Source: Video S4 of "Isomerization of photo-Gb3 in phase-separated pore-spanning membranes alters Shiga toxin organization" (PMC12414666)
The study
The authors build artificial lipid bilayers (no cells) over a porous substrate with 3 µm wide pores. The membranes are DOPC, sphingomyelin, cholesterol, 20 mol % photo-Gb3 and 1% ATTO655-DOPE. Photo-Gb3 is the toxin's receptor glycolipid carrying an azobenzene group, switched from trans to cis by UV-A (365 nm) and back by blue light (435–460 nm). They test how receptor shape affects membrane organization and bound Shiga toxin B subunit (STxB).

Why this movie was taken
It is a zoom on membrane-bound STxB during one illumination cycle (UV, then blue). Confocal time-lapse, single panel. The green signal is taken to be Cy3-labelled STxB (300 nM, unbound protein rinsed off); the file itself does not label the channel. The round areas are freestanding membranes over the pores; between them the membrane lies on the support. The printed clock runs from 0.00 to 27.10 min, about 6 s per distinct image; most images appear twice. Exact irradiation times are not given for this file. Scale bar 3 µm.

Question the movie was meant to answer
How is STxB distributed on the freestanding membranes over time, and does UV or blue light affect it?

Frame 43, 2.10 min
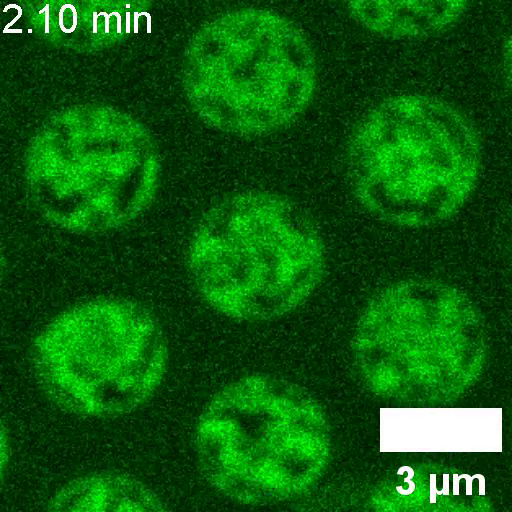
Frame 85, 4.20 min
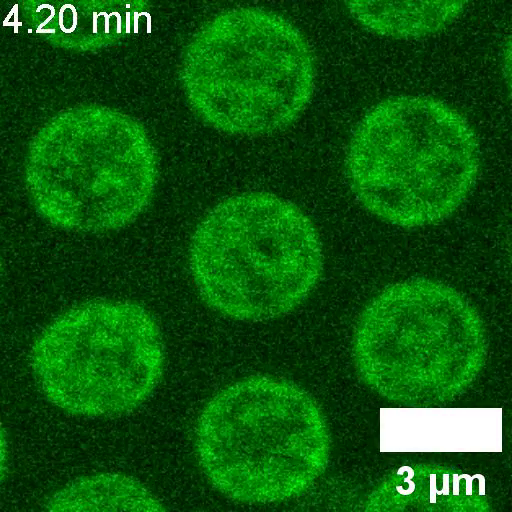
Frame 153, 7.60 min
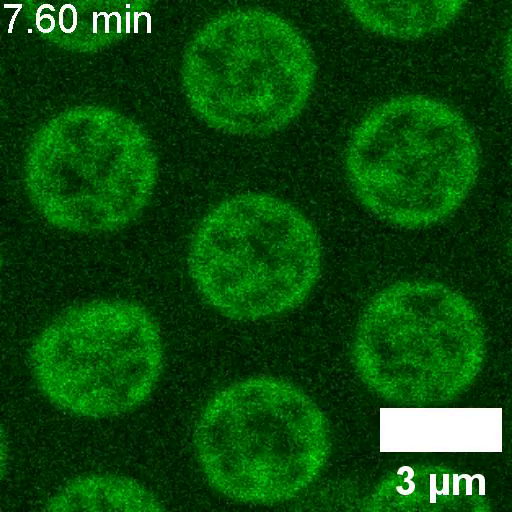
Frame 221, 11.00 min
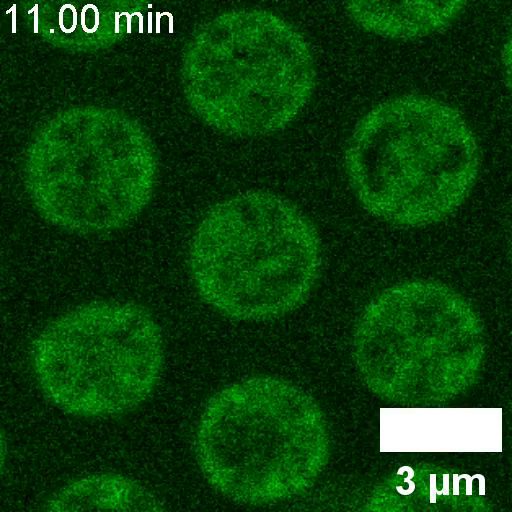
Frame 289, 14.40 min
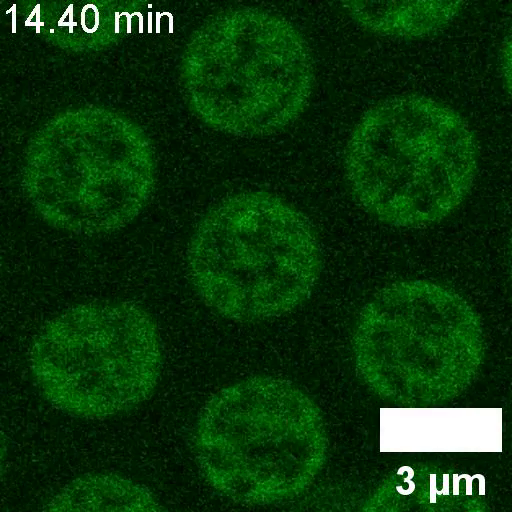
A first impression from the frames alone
STxB and the lipid dye are depleted together instead of avoiding each other. Seen: STxB-poor patches persist from the UV pulse to the end. The notes report that the lipid dye tends to dim in the same patches. Known: STxB usually gathers in ordered membrane, which such dyes normally avoid, but a label on the Gb3 fatty acid moved STxB into the disordered phase (PMC6899692). Inference: the azobenzene tail may carry receptor and toxin into the disordered phase, making toxin placement depend on the buried tail. Alternatively the membrane leaves focus there, dimming both labels without any phase separation.

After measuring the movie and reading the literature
Toxin and lipid-dye patches match, probably through bleed-through
After UV, patches poor in bound Shiga toxin also look poor in the lipid dye, but from about 40 seconds after the pulse the match is what toxin light leaking into the lipid channel would give, and only the first seconds, in four of six membranes, show more than that.

The first reader saw toxin-poor patches that also look poor in lipid dye and proposed that the azobenzene tail carries receptor and toxin into disordered membrane. The sighting is right; the reading is not supported.

Tests that would settle it are absent from the files: a toxin sample without lipid dye, and axial stacks. What follows rests on one recording.

Video S4 registers to Video S3 with r 0.97-0.995, so toxin and lipid can be compared from separate panels. Their residual correlation inside pores is 0.29 before UV, 0.76 in the first image after it and about 0.5 to the end, against 0.11-0.16 when shifted in time. It is positive in 16 of 16 pores of the wider view. Lipid-bright spots lie on toxin-rich membrane, the opposite of disordered lakes in an ordered, toxin-bearing membrane.

A shared pattern can come from shared biology, shared height or shared light. The first two make lipid change in proportion to the dye already present; leakage gives the same slope everywhere. At frames 77-121 the slope is 43-48 in 6 of 6 pores, though their lipid/toxin ratio differs 4.5-fold. The exponent is 0.01, where leakage predicts 0 and the others 1, and planted examples are recovered correctly. One dye-rich pore supplies most of that range, and the result uses the display gamma stated for Fig. S7; no gamma tried brings it near 1. One subtraction removes most late correlation in 6 of 6 pores.

The account is not perfect. Slopes before UV are 43-85, slopes at the end fall to 31-43, and a slow toxin rise before UV lifted the lipid signal only part-way to the leakage prediction in 5 of 6 pores. Cy3 as the source is an inference, since emission bands are not given. I put leakage as the main cause of the late match at about 70%.

The first image after UV is different. Bleed-corrected correlation is 0.53-0.77 in 4 of 6 pores, 0.12 in one and -0.26 in the dye-rich one, and it fades within about a minute. Toxin-free movies show no jump in lipid texture at UV. Brief co-enrichment or a shape change could explain it; neither is shown.

The paper reports lakes and toxin fluctuations together and places toxin on ordered membrane, without comparing the channels. That an altered Gb3 tail can send toxin to disordered membrane is already published. What remains is a caution about reading lakes from this lipid channel, and a short transient worth one controlled experiment.

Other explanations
1. Toxin and receptor persistently in dye-rich disordered membrane (first reader): about 5%. For: positive raw correlation. Against: late exponent 0, not 1.
2. Brief real co-enrichment of dye and toxin after UV: about 20%. For: bleed-corrected r 0.53, 0.77, 0.57, 0.76 in 4 of 6 pores at frame 43; above 0.25 in 3 of 6 at frame 45 and 2 of 6 at 49-55. Against: 0.12 and -0.26 in the other 2; slope exponent at frame 43 is -1.21, not 1, so the dye-rich pore disagrees; one UV pulse.
3. Height or focus change: about 15% for frames 43-55, under 10% later. For: relative slopes 0.73-0.95 in 5 of 6 pores at frame 43, near the 1 expected. Against: in the dye-rich pore lipid is nearly flat while toxin doubles; late exponent 0; authors argue high tension excludes undulations. No axial data.
4. Usual segregation, toxin on ordered membrane, hidden under leakage: not excluded late. A larger correction (48) gives -0.52 to -0.18 late, but also -0.33 to -0.17 before UV, so it is not evidence.
5. Compression or merged-panel mixing: unlikely, as separate files/panels were used and time-shifted controls are low.

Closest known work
Nearest opened: PMC8071800 (passages): Gb3 with a fluorescent fatty acid goes partly to ld and Cy3-STxB then binds ld; other synthetic Gb3, even unsaturated, holds STxB on lo. Differs: static label, no light switch.
PMC6899692 (passages): states the same for fatty-acid-labelled Gb3 in GUVs.
PMC7297801 (passages): StxB prefers ld with Gb3-FSL (dioleoyl anchor), lo with other species.
PMC5422513 (passages): acyl-labelled GM1 sends cholera toxin to ld.
PMC12414666 (opened): same data, no channel comparison.
Left as new: only a possible light-triggered, seconds-long version (unproven), and the leakage warning for this data set. Six searches found neither.

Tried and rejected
Merged green as main readout (colour mixing). Noise-variance slope correction, unstable at frames 45-51, replaced by lagged covariance. Mean-level time fit, degenerate. Calcein as focus control: r with toxin 0.08-0.15 between UV and blue. The 23% pre-UV toxin rise (81.5 to 100 whole-image) is unexplained; focus drift is possible and weakens the pre-UV step test.

